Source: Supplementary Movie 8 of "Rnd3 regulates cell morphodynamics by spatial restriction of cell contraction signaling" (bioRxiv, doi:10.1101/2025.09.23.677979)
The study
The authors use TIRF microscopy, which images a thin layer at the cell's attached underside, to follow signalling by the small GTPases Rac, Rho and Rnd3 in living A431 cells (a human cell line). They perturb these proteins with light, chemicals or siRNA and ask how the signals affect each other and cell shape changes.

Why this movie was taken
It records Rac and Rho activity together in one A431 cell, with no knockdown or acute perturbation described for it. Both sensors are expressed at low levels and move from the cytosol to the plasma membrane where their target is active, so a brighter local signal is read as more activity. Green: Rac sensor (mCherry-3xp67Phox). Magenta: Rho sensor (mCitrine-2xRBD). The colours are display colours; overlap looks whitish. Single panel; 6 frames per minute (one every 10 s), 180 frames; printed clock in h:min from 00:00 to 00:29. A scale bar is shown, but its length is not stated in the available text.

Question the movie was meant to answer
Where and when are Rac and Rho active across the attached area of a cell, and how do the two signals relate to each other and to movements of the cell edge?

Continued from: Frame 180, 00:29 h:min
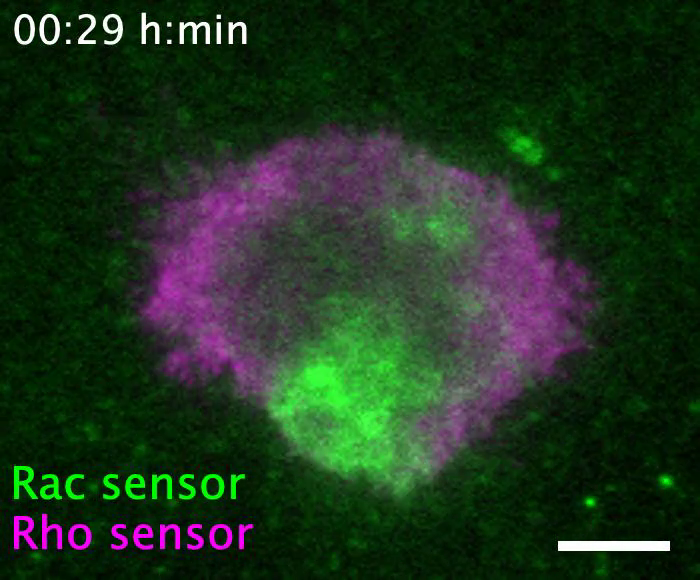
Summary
The A431 cell runs its edge through local, repeating pulses of Rac and Rho activity. Rac-rich edges usually advance, probably through Arp2/3-driven actin assembly. Rho often appears there as Rac fades, and retraction, when it comes, follows later, probably through myosin contraction. At 00:00 Rac marks one end and Rho the opposite rim. Rac pulses there until about 00:05, then moves along a flank, and by 00:07 new patches ignite on the opposite flank. That flank becomes a broad Rac-rich front by 00:14, facing a Rho-rich rear. From about 00:16 to 00:23 the front breaks into staggered pulses, and several lobes run Rac, then Rho, with Rho peaking roughly 1.5–3 min after Rac. Some of these lobes later withdraw. A renewed broad Rac pulse at 00:25 collapses by 00:26. By 00:29 Rac occupies another side while Rho lines the former front. The attached area grows by about 60% until 00:20 and then levels off. One-sided spreading and a smaller withdrawal of the rear carry the cell about half its initial width toward the second front, mostly by 00:20; afterwards it mainly reorients.

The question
The movie answers the where and when clearly, but the relationship only partly. Rho is strongest in a peripheral band and weakest at the cell centre; Rac is strongest at advancing edges but also sweeps transiently through inner zones. Along the whole edge, Rac is highest while the edge advances, with no delay beyond about 20 s, and Rho is slightly higher where it retracts. The frames at 00:07, 00:14 and 00:29 show this segregation and its reorientation, but overlap and neighbouring activity show that exclusion is incomplete. The two signals weakly avoid each other at the same moment, and Rho tends to rise about 2–2.5 min after Rac, as single lobes show by 00:20 and 00:23. This average trend is weak, so it is not a fixed rule. Delayed Rho activation fits best, and agrees with other work in which photoactivated Rac1 raised Rho in about two thirds of A431 cells and active Rac recruited the Rho activators Arhgef11 and Arhgef12 (PMC10724141). Without perturbation, this movie alone cannot separate it from release from inhibition, spreading or edge-movement feedback.

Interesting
Rac zones shift along the edge and inward (00:05–00:07, 00:26–00:29). They could be travelling excitable waves linking successive fronts. Confidence is moderate, because sequential ignition looks similar. Faster TIRF with a neutral membrane marker, then local optogenetic Rac activation, would test propagation.

Rac re-ignites where Rho was recently active (00:07, 00:25–00:26). Rho may therefore not set a lasting refractory state. The observation is fairly secure, the interpretation less so. Brief optogenetic Rho activation, followed by Rac activation after varied delays, could measure any refractory period.

Rho-rich lobes withdraw after minutes, while the Rho-rich rear barely moves from 00:14 to 00:25 and then gives way in sections. Adhesion strength or slow myosin build-up may decide whether Rho produces retraction. The mismatch is clear, but its cause is a guess. Imaging myosin and paxillin with traction forces, then inhibiting ROCK, would test this.

